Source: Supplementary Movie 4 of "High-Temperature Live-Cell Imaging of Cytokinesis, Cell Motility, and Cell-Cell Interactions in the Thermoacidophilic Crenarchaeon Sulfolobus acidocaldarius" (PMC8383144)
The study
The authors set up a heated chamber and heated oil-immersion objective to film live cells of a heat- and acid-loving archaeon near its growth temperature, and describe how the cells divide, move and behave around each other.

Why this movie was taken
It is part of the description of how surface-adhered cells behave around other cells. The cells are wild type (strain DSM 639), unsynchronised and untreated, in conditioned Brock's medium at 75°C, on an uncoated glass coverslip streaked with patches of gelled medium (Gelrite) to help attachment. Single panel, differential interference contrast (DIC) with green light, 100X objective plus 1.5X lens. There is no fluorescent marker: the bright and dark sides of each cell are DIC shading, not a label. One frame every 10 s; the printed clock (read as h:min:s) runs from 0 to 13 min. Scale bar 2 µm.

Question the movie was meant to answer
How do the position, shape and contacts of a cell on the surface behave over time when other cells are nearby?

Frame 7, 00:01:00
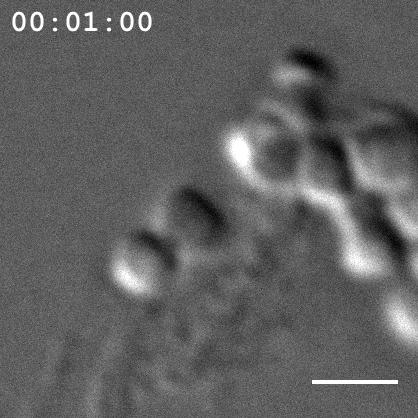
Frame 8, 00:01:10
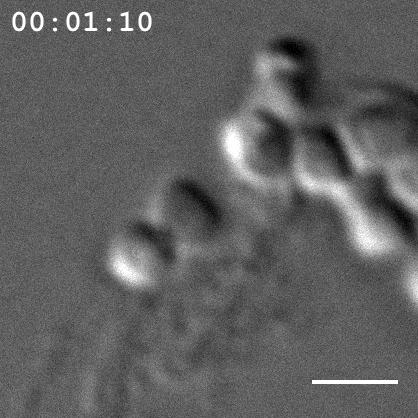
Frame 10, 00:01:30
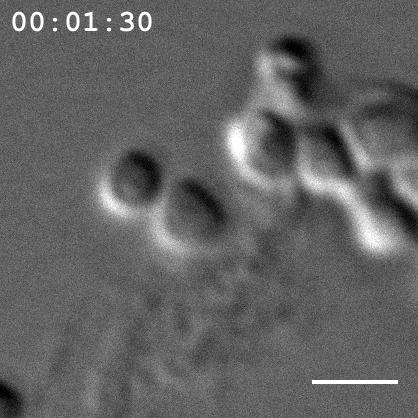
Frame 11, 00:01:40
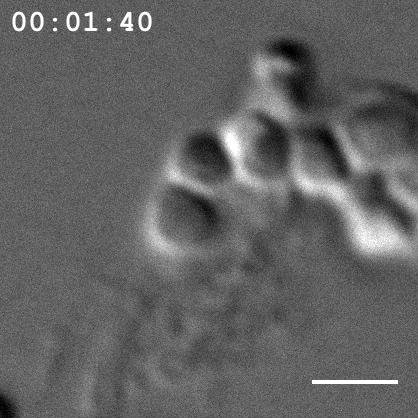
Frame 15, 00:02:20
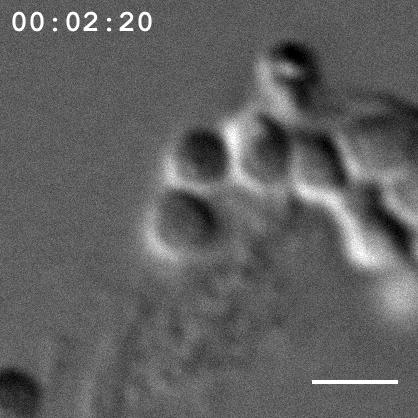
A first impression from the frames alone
A cell that swings freely beside one neighbour stops swinging once it sits between two. Seen: from 0:40 to 2:40 the visitor changes bearing around the lone cell by tens of degrees at nearly constant spacing. After the third docking at 2:40 it stays in the notch until 13:00. Known: a small cell on one short flexible tether should swing thermally. Inference: two weak contacts may together make one long-lived bond, so rafts could grow at notches rather than at single-cell faces. Simple confinement by two bodies is not excluded, and this is one cell.

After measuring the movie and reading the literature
Roaming archaeal cell parks between two neighbours
One heat-loving microbe circled a neighbour, entered and left the gap beside a second neighbour twice, then on the third entry slid deeper and stayed still for over eight minutes, a sequence its authors already describe and draw.

What cannot be tested comes first. No flow, pilus mutant, faster imaging or large set of dwell times is available, so the cause of the arrest is open. What follows is one cell.

The behaviour is real. From 0:40 to 2:40 a small cell changes bearing around a lone, settled cell from about 226 to 65 degrees, with back-swings, at 1.45-1.74 µm spacing (three frames are defocused). From 4:30 to 13:00 its bearing stays within 2.6 degrees, with a median step of 0.016 µm. Drift is removed by measuring relative to the lone cell, and frames are not repeats.

Two corrections matter. The cell did not stop on docking at 2:40: it slid about 0.7 µm further inward over roughly 110 s and then became still. And contact with two neighbours was not sufficient for this cell: two of its three such dockings were reversed. The lasting site was deeper, bordered gel texture, and its facing sides look flattened. Those differences came together, so none can be named the cause.

The other movies do not settle it. At matched 20 s sampling the two-contact plateau (2.3-2.4 degrees per 240 s) was steadier than the one-contact pair in Movie 5 (6.3 degrees over 240 s, 9.4 over 380 s), and Movie 3's pair turned 25.5 degrees in 130 s. That favours the first reader's direction, with one cell against two pairs. Against it, a third cell in Movie 3 touching two others left by the next frame (a check pictures; Supplementary Figure 3). Three-cell contacts in Movie 5 also broke up, although there the neighbour moved too.

My preferred reading, at about even odds, is a motile cell on reversible contacts that wedged deeper and was then held by larger contact area and perhaps the gel. A joint bond from two contacts, steric confinement and gel capture remain possible. Later work shows retracting Aap pili drive twitching and cell-cell interactions in this species (PMC11178785); pili are not visible here.

The source paper already has the finding. Figure 3C shows this same event as reversible, then stable, squeezing. The legend narrates two exits and a permanent return. The text reports motile cells becoming non-motile on meeting new neighbours, contrasted with pairings of about 2 min, and proposes cluster growth by intercalation. What is left is a timing measurement in one cell. Interest is low.

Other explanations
1) Two weak contacts jointly make a long-lived bond (first reader): about 20%. For: the matched steadiness comparison above (1 cell versus 2 pairs). Against: 2 of 3 two-neighbour dockings reversed here; in Movie 3 the third cell of a three-cell contact left within one frame (57 to 58, a check pictures; Supp. Fig. 3). Movie 5 shows three-cell contacts at frames 101 and 121 that break up by frames 105 and 123, but the large neighbour itself moves and identity is assumed between 20 s samples, so this is weak. A probabilistic bond is compatible with 2 of 3 failures.
2) Steric confinement alone: about 15%. For: gap about one cell wide. Against: the cell had left twice by the outer side; that this side is still open is read by eye.
3) Capture by gel or glass independent of neighbours, as main cause: about 15%. For: final site borders gel texture; in Movie 5 a cell with no touching neighbour settles near gel, moving slowly (frames 55-79), and it stays in place after its later partner leaves (frames 183-199). Against: no direct evidence of substrate attachment here.
4) Artefact: under 3%; relative coordinates remove drift.
Thermal versus active swinging cannot be told at 10 s per frame.

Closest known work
PMC8383144 (source, opened): same cell, same event, same arrest on meeting two neighbours, same cluster-growth proposal. Left over: only the measured timing of the inward slide and the plateau, in one cell. PMC11178785 (opened at passages): Aap pilus retraction drives twitching and dynamic cell-cell interactions; aapF mutant wobbles about a fixed point; tracks including cell-cell interactions were discarded, and neighbour number was not in the passages read. PMC4565587 and PMC8132470 (search listing only, not opened): pilus-driven clustering in Neisseria gonorrhoeae; neighbour-number effects not checked.

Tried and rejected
Lone-cell template match failed in frames 5, 7, 8 (below 0.8); circles used instead. Raft-cell tracking jumped at frame 61; not used. Movie 5 lower cell lost after frame 181 (match about 0.4); only frames 143-181, 380 s, are claimed. My first draft said over 8 min for that pair and called one-contact pairs 'stopped'; both were too strong: the pair wobbles 6-9 degrees and Movie 3's pair turns 25 degrees. The Movie 3 large-cell template match drops to 0.71-0.76 in frames 69-70, so its last turn is less certain; over frames 59-67 the range is 8.1 degrees. I looked for other departures in this movie: the cell or cells above the raft, present through frame 44, left over frames 45-46, but their contacts overlap in depth and cannot be counted. No stiffness or diffusion estimate was tried.

